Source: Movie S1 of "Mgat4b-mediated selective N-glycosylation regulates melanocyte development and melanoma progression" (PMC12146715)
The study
The authors ask what mgat4b, a gene for a Golgi enzyme that adds a particular N-glycan branch to some glycoproteins, does in melanocytes (pigment cells derived from the neural crest) and in melanoma. In zebrafish they disrupt the gene in the melanocyte lineage only, using a plasmid in which the mitfa promoter drives both Cas9 and GFP and a U6 promoter drives the guide RNA.

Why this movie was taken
It is the control for a comparison with embryos given an mgat4b guide RNA (Movie S2). The embryo was injected with the same plasmid carrying a non-targeting guide RNA. It is described as 28 hours post fertilization (hpf); we take this as the age at the start, which is not stated outright. Green is GFP driven by mitfa, marking melanocyte-lineage cells; it is not a melanin signal. Single panel, fluorescence on black. The printed clock runs from 0 to about 11 h 55 min over 154 frames, so about 4.7 min per frame if evenly spaced. Scale bar 200 µm.

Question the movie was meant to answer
In a control embryo, what shapes do the GFP-positive cells have, and do they move, how far and in what directions?

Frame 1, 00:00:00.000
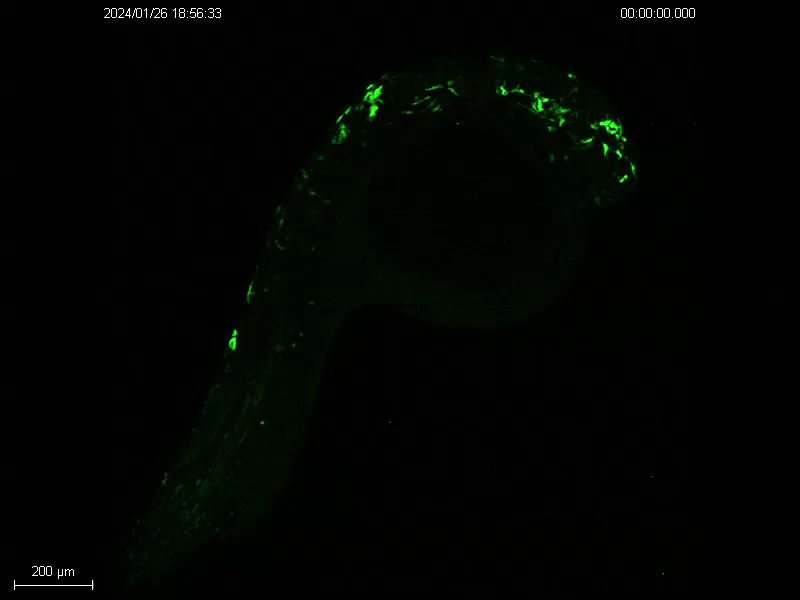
The labelled cells are the neural-crest-derived pigment lineage of a roughly one-day-old zebrafish embryo, caught during dispersal. In zebrafish, crest cells leave the dorsal neural tube, switch on the transcription factor Mitfa, and crawl either beneath the epidermis or between neural tube and somites, differentiating into melanocytes as they spread. This movement depends on surface glycoproteins such as integrins and cadherins, whose N-glycans are branched in the Golgi by enzymes including Mgat4b. Here Cas9 is made with a non-targeting guide, so mgat4b should be intact and the cells should show baseline shape and motility.

The brightest cells lie over the head, around the presumed eye region and behind it, with another cluster at the head–trunk boundary; fewer sit along the dorsal trunk, and only faint, small signals reach toward the tail. This fits the known head-to-tail order of crest development, although mosaic plasmid inheritance could also produce patchiness. Several cells between the head clusters are drawn out into spindles, and others look angular or branched, shapes suggestive of migrating cells, though one frame cannot show movement. The yolk is almost free of labelled cells. GFP reports mitfa promoter activity, so some cells may be precursors still able to form other pigment cells.

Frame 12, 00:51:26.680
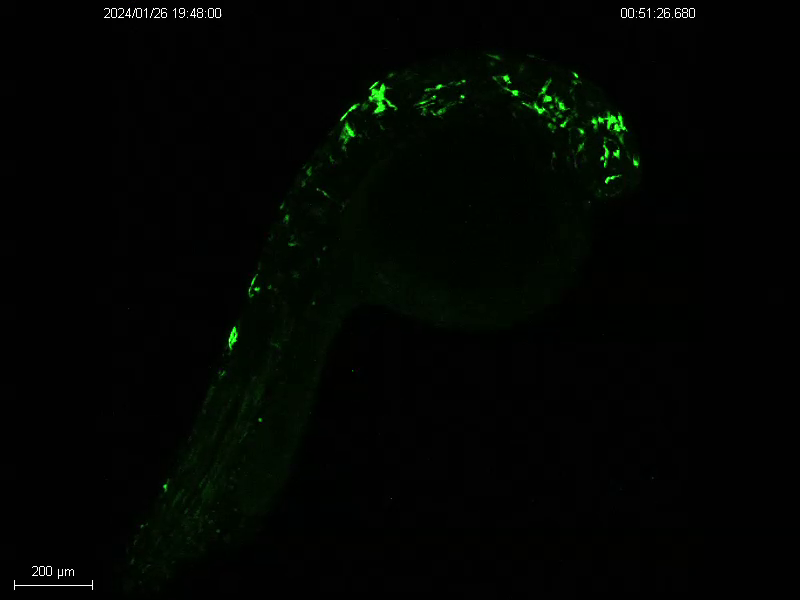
The pigment-lineage cells are actively crawling and remodelling, which confirms that the stretched shapes seen at the start belonged to motile cells. In the head, cells in the patch behind the presumed eye loosen into a more scattered group, with labelled cells now further dorsally and ventrally, while those around the eye rearrange individually rather than as a sheet. The spindles between the head clusters now show compact bodies with thin processes, as expected when actin-driven protrusion and rear contraction alternate.

The cluster at the head–trunk boundary mostly stays put, extending short arms. On the dorsal trunk, the brightest cell shows a process reaching about 45 µm headward at about 42 min, in one frame only, and it is gone by 47 min. That is very fast for probing, so a momentary movement during the scan or an overlapping neighbour is as likely; the cell itself keeps its place.

More cells are visible in the head and anterior trunk, probably through GFP accumulation, though cells entering the imaged depth could contribute.

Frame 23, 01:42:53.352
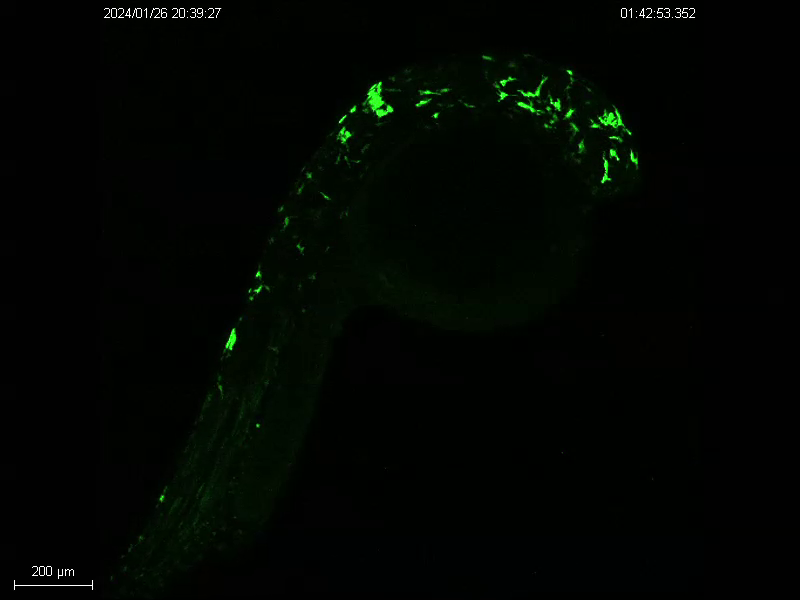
The pigment lineage keeps dispersing, but over this interval the cells change shape and direction more than they travel far. Behind the presumed eye, compact cells extend longer, angled arms and spread into a loose, branched network. Each cell is probably using actin-based protrusions to sample matrix and neighbours before committing its body. Near the front of the head, one cell turns from lying crosswise to a long dorsoventral shape that meets or overlaps the cell above, so polarity is still reversible. The bundle of spindles between the head clusters breaks up, and one member shortens and settles nearer the yolk.

The head–trunk cluster remains anchored while its outline shifts. The brightest trunk cell again looks longer headward in a single frame near 70 min, by about 25 µm, which is too brief to tell quick probing from movement during the scan; it makes no net migration. More small, stretched cells are visible on the anterior flank. Farther back, labelled spots shift slightly tailward together, so axis elongation or embryo movement probably contributes there, rather than crawling alone.

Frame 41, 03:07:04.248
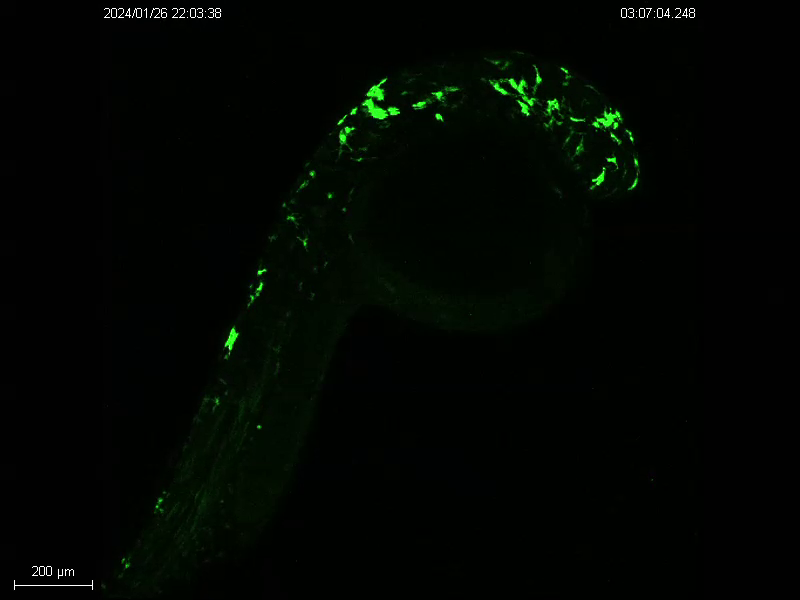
The pigment lineage now turns probing into some directed spreading, most clearly toward the front and underside of the head. The long cell near the front of the head extends a foot ventrally, then separates from its upper neighbour and shortens into an oblique body. Another cell elongates along the anterior margin to its ventral end, so labelled cells now trace curved paths, probably following the surface of the eye. Displacements are only tens of micrometres in 84 minutes, slow enough for protrusion, adhesion and rear release to be the limiting steps.

The head–trunk cluster, anchored until now, begins to open: its ventral part pushes an arm headward early and remains extended, while the upper part tapers dorsally. Mutual repulsion on contact, known in other crest cells, could contribute but is not shown here. Behind the presumed eye, the cells reorganise into thicker oblique strands.

The brightest trunk cell still stays in place. Small cells become clearer near the tail, consistent with later mitfa activation there or with GFP accumulation.

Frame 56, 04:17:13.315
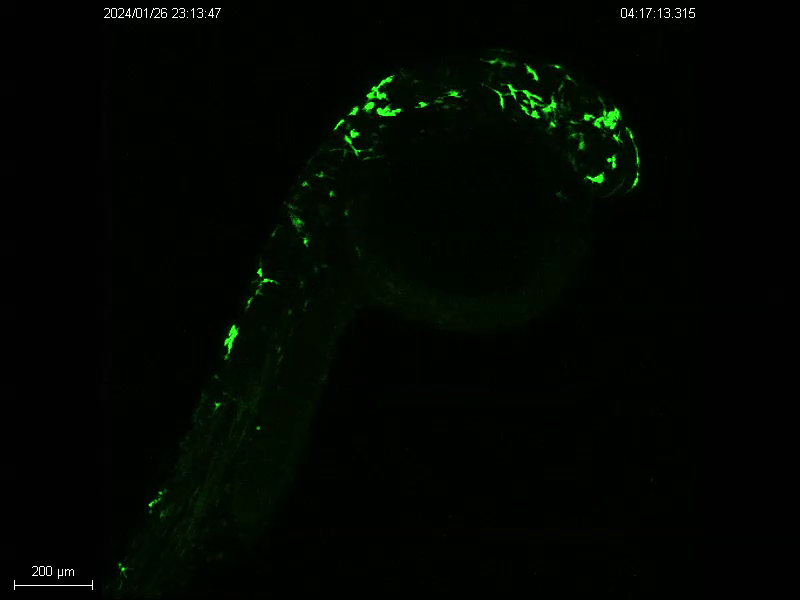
The pigment lineage's dispersal now reaches the head–trunk cluster, which had only begun to open. Its dense upper mass thins into a tapered dorsal string by about 3 h 45 min, then resolves into separate compact and elongated bodies. Some now line the dorsal edge tailward, while thin processes reach ventrally, so spreading is not all in one direction. Weakening cell–cell contacts plus traction on the surrounding matrix would explain this, though neither is visible here.

Around the presumed eye, the oblique ventral cell reorients crosswise, sends up a transient branch near 3 h 54 min, and shortens again. Cells along the anterior margin stretch into a slender arc, strengthening the idea that tissue surfaces guide them. Behind the eye, strands thin into a branched mesh.

On the anterior trunk, one dorsal cell grows a ventral side arm from about 4 h, and elongated flank cells point ventrally, perhaps starting ventral migration. The brightest trunk cell frays at its ends but stays anchored. A small spindle near the yolk fades; depth change or dimming could explain it.

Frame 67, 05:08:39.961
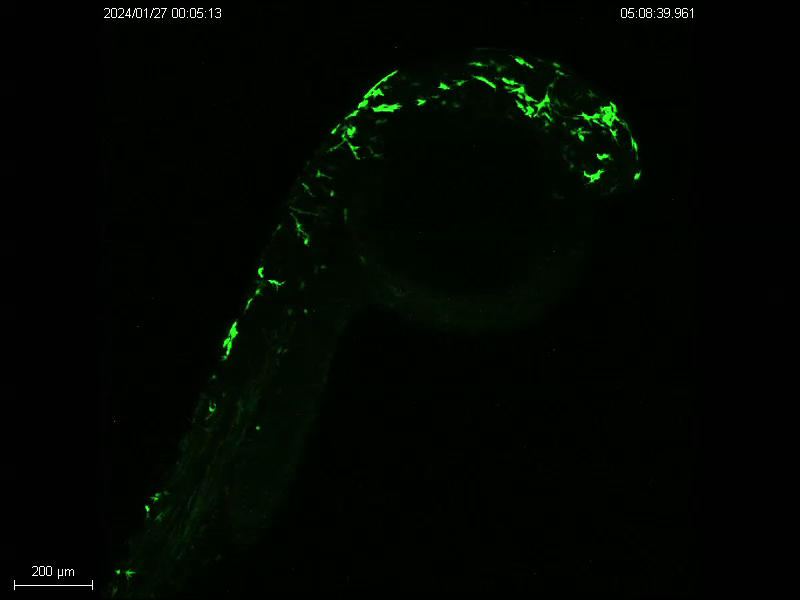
The control pigment lineage shifts from loosening clusters to spreading as single polarised cells, each choosing its own direction. At the dorsal edge of the head–trunk cluster, labelled bodies draw into a long, smooth arc reaching headward, probably guided by the overlying epidermis or neural tube surface. Just behind the head patch, a dorsoventral cell curves, swings parallel to the body axis and shifts tailward by a few tens of micrometres, so neighbouring cells move in opposing directions.

Around the eye, one compact cell grows radiating arms by about 5 h, and the ventral cell branches again. The ventral end of the anterior arc thins, leaving a compact body, consistent with retraction or separation.

On the trunk, the "side arm" noted earlier now looks like a second cell: a hooked dorsal body and a branched ventral body have separated. Division is possible but was not seen. Flank cells grow longer, thinner processes, while the brightest trunk cell stretches but stays in place.

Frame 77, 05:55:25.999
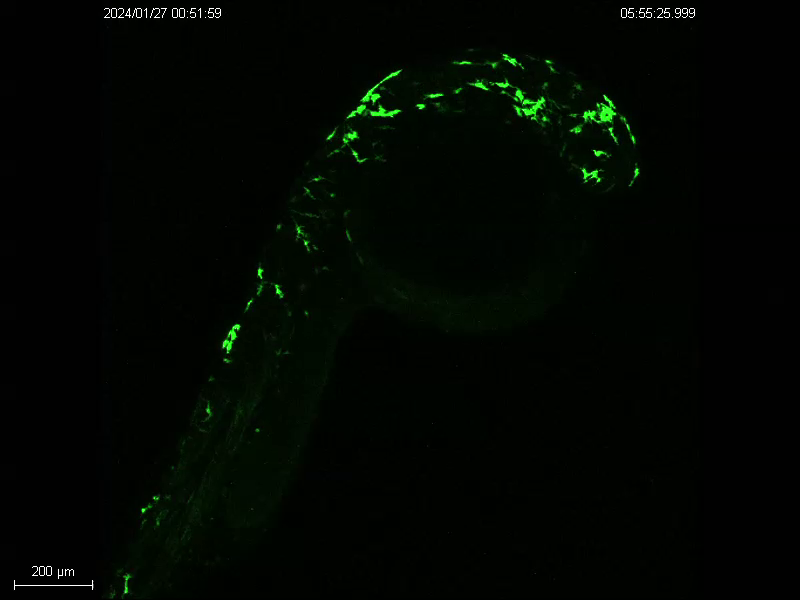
The control pigment lineage keeps repolarising cell by cell, and a labelled cell now starts moving along the yolk. At the trunk–yolk border, a faint body already present there stretches ventrally from about 5 h 20 min, and by about 5 h 36 min a brighter, slender part forms at its ventral end and moves off, leaving a dim signal behind. It could be one cell shifting its body along an extended process, one of two overlapping cells leaving, or a division, which was not seen. A weaker cell lies ahead of it, farther ventrally. All hug the yolk, probably guided by its surface, although GFP accumulation contributes.

On the anterior trunk, the ventral of the two separated cells swings from crosswise to steeply ventral and shifts roughly 20–30 µm, while the dorsal cell sends a faint arched arm toward it. Near the tail, a crosswise cell turns along the body axis by about 5 h 40 min, so posterior cells are motile too, not merely carried by axis growth.

Behind the eye, the long dorsal branch thins and the mesh becomes more compact, consistent with retraction. The radiating cell over the eye looks broader, and the anterior arc's ventral body re-elongates. The head–trunk arc and brightest trunk cell largely hold position.

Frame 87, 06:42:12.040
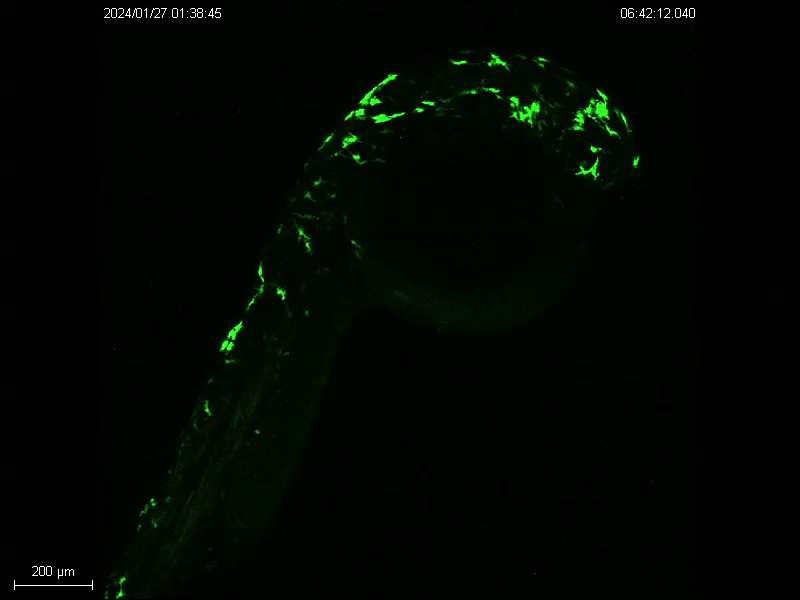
The control pigment lineage keeps crawling as single cells along tissue borders, and the cell on the yolk now gives clear evidence of directed migration. It slides ventrally along the trunk–yolk border by a few tens of micrometres, steadily rather than in one jump, and closes on the weaker cell ahead. This makes real movement, not just GFP accumulation, the better explanation there.

Around the eye, cells still reverse polarity. The ventral cell extends a long dorsal arm by about 6 h 19 min and keeps it, becoming three-armed. The compact radiating cell loosens and sends arms ventrally, while the lowest body of the anterior arc shortens and draws back dorsally.

At the head–trunk boundary, a crosswise body stretches headward toward a row of thin cells, while the dorsal arc shortens slightly. On the trunk, the hooked dorsal cell elongates and the brightest cell extends headward, forming an almost continuous string; whether they touch is unresolved.

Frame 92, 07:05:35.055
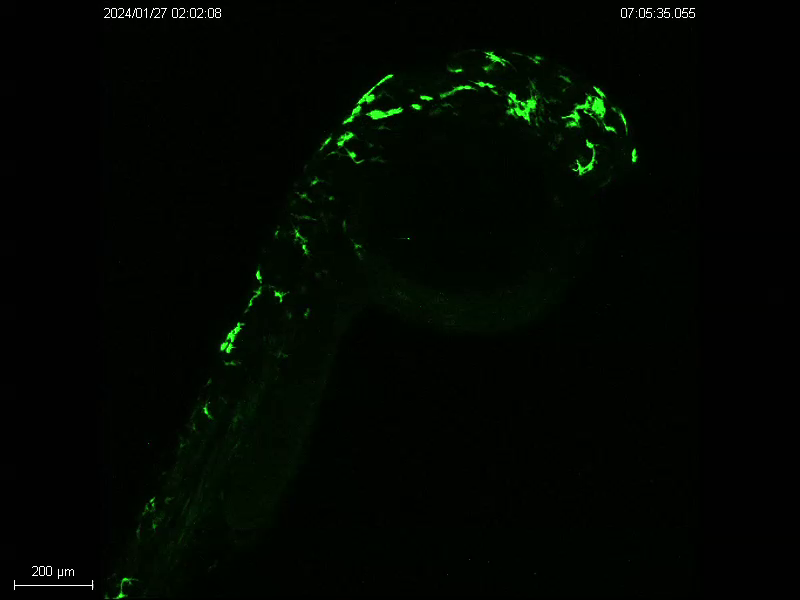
The control pigment lineage mostly changes how cells touch or line up with neighbours, with little net travel in these 23 minutes. Around the presumed eye, the three-armed ventral cell keeps its dorsal arm, which curves and meets or overlaps the small body above by about 6 h 50 min. Together they form a crescent that lasts, probably shaped by the eye's surface. Above it, the radiating cell group lengthens a tailward arm.

At the head–trunk boundary, the crosswise body withdraws its headward tip and thickens, while cells farther forward draw into a longer, thin row with gaps. On the trunk, the near-continuous string breaks into pieces, so any contact there was brief.

The yolk cell advances only slightly, so its earlier steady slide has slowed; the dim signal it left behind dorsally brightens and lengthens, perhaps a follower or a trailing process. Near the tail, a compact cell extends a crosswise arm late in the interval. Head cells also shift together by roughly 10 µm, more likely head straightening or embryo movement than crawling.

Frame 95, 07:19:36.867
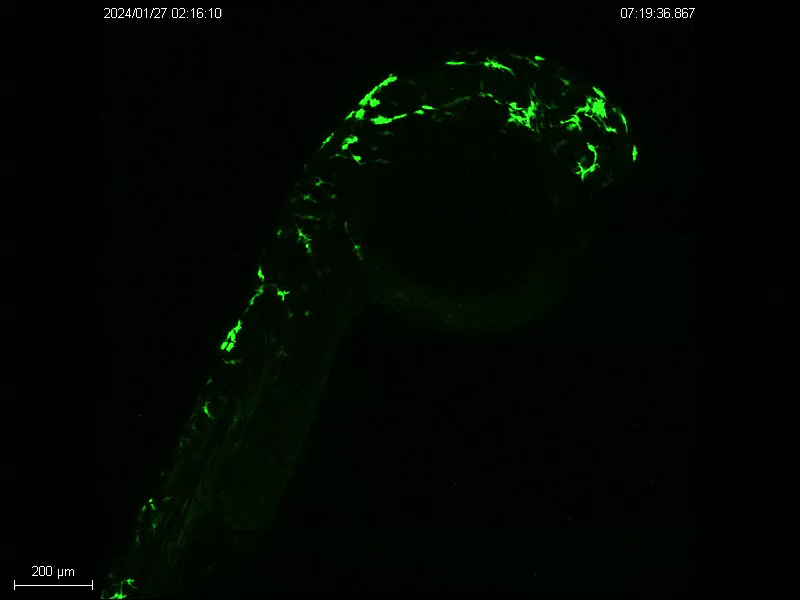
The control pigment lineage extends and retracts within minutes while its cells travel little. Along the dorsal margin of the head, a short body stretches progressively over about 10 minutes into a slender spindle aimed at the branched cell ahead, which lengthens an oblique arm of its own; both probably polarise along the overlying tissue surface. At the head–trunk boundary, the crosswise body thins and reaches headward again, so its earlier withdrawal was temporary.

On the anterior trunk, a faint, thin arch still spans from the dorsal string to the branched ventral cell, though contact cannot be told from overlap. Near the tail, the crosswise arm bends and its far end thickens into a body while the stalk behind it thins, as if a cell body moves into the arm or two overlapping cells part. The eye crescent persists, and the yolk cell creeps on until it meets or overlaps the weaker cell ahead.

The thin row and the patch behind the eye shift ventrally together by roughly 10–25 µm, with uneven steps and dimming in the row; tissue or embryo movement is likelier than coordinated crawling.

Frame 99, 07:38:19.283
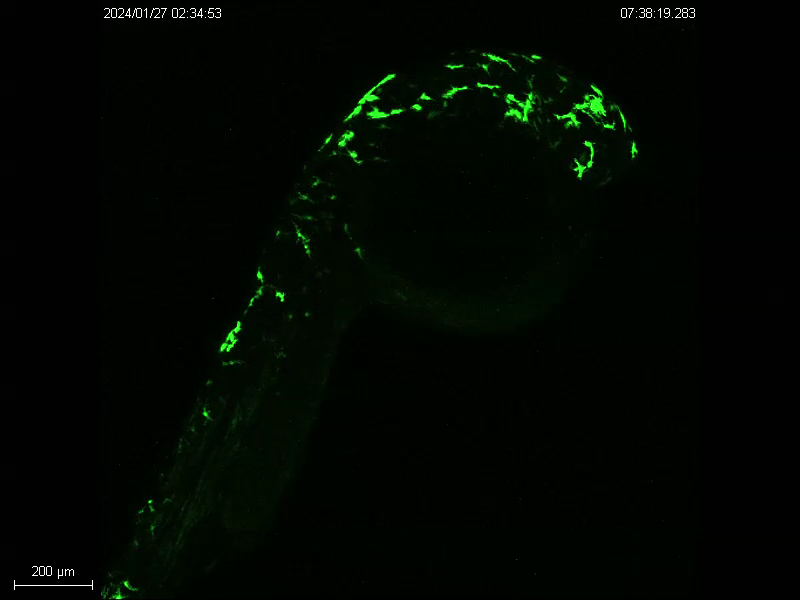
The control pigment lineage again remodels protrusions more than it migrates, and part of the previous movement reverses. The row between the head clusters and the patch behind the eye return dorsally by roughly 15–20 µm, while the eye crescent shifts less. Such shared, reversible displacement strengthens the case for tissue or embryo movement. The row's fading and rebrightening within minutes is too fast for GFP turnover, so changing depth is likelier.

True shape changes continue on the anterior trunk. The branched ventral cell becomes more compact and turns dorsoventrally, as expected if it retracted an arm, while the arch between it and the dorsal string dims but stays faintly visible. The link is therefore longer-lived than the cell's own arms, whether it is contact or overlap.

Around the eye, the crescent persists and its ventral cell keeps a forked foot. The spindle at the dorsal head margin shortens, so its extension was reversible. The yolk cell creeps only a few micrometres ventrally, while its dorsal neighbour sends a thin, beaded process toward it.

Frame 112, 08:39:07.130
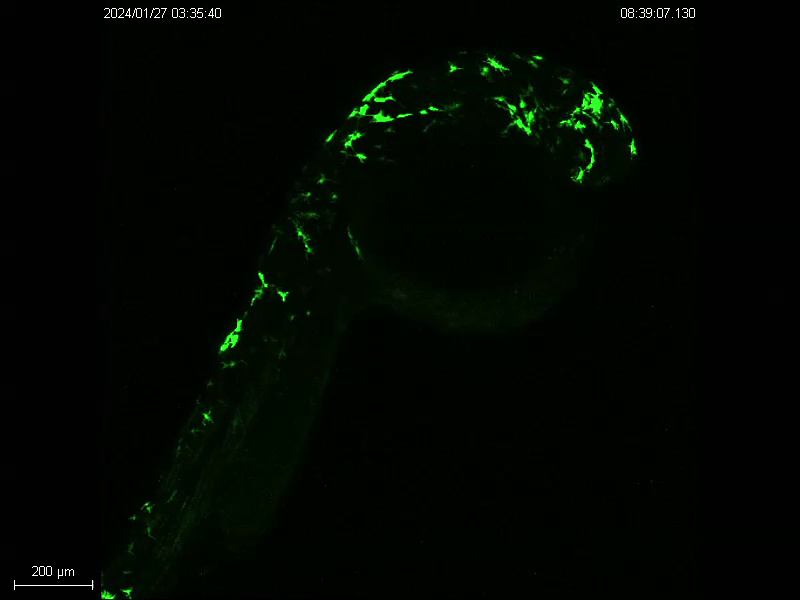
The control pigment lineage now pairs a slow headward advance at the head–trunk boundary with rounding-up farther forward. The dorsal arc pushes its tip headward by roughly 20 µm over about 50 minutes, with a larger jump in the last ten. Its underside now carries several headward-pointing bodies, as if neighbouring cells share a polarity cue. The jump coincides with the patch behind the eye and the row shifting ventrally, so tissue movement probably contributes there.

From about 8 h 20 min a gap opens between this row and the patch, and the forward row cells dim; retraction and changing depth are both possible. At the dorsal head margin, spindles shorten into compact, short-armed bodies, probably pausing and resampling their surroundings.

Along the yolk, the follower lengthens and nearly joins the leader by about 8 h 6 min, and both stay aligned with the border while advancing little. The eye crescent persists. On the trunk, the branched ventral cell regrows short arms, while the brightest cell stays anchored.

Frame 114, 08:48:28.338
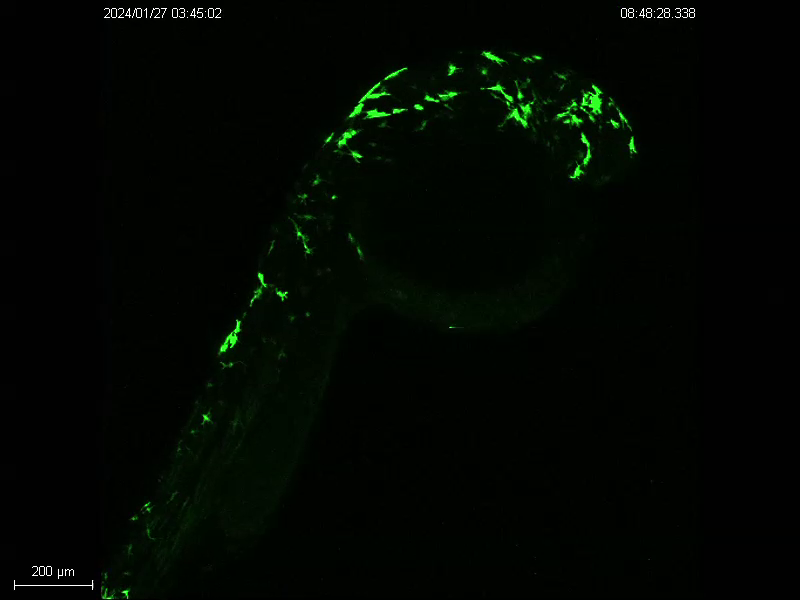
The forward part of the control pigment lineage swings back toward its earlier position, mostly because the tissue carrying it moves rather than because cells crawl. Within the first five minutes, the patch behind the eye shifts dorsally by roughly 20 µm, the forward row cells rise and rebrighten, and the eye crescent shifts less; these positions then largely hold. Neither crawling nor new GFP would act this fast across several cells, so head or embryo movement with a change in depth is likelier.

The gap between row and patch narrows again as the row rebrightens, so retraction is a poor explanation for the earlier dimming. The dorsal arc's tip also recoils by about 10–20 µm, so part of its late headward jump was tissue movement too.

Genuine remodelling is smaller. A short-armed body at the dorsal head margin draws out into a spindle, repolarising after its pause. Along the yolk, the follower's rear end shortens while the leader stays put, consistent with rear retraction. The brightest trunk cell remains anchored.

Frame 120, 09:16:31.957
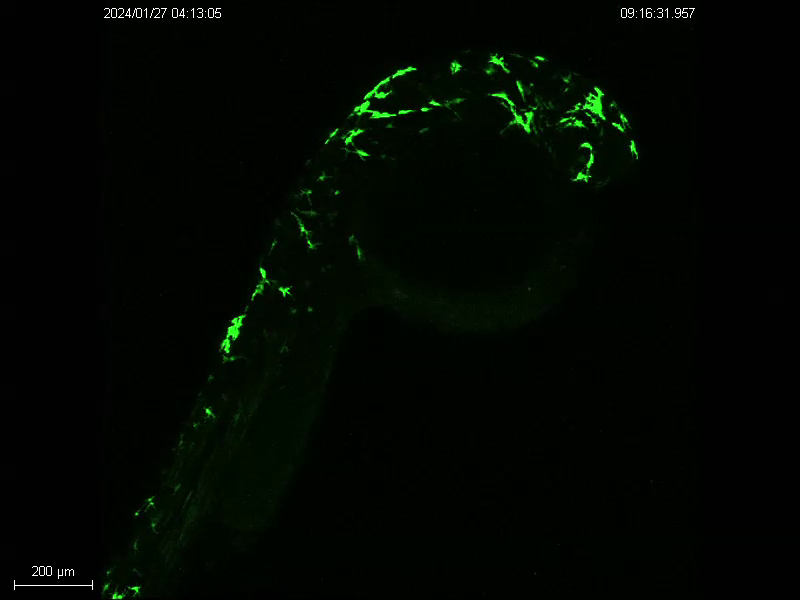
The control pigment lineage is carried headward along the trunk and the head–trunk boundary while single cells keep remodelling. The dorsal arc's tip gains roughly 20 µm, but the separate cells just below it and the cells of the trunk move headward by about 15–18 µm in the same half hour, so most of this advance is body movement and only a small part can be protrusion. The arc also becomes more beaded, suggesting several cells in a file. Below it, elongated bodies align with the forward row into a thin, nearly continuous line; overlap cannot be told from contact.

Behind the eye, side branches thin and the mesh resolves into a thicker oblique strand, as if arms retract and cells align. The eye crescent shortens into a hook, with its dorsal end drawing down and its ventral body spreading short crosswise arms, so this shape is reversible too. At the dorsal head margin, a spindle becomes branched again.

The yolk pair stalls. Near the tail, labelled cells at the edge of the field look brighter and more numerous, partly because the shift brings more of the tail into view. The brightest trunk cell broadens at its site.

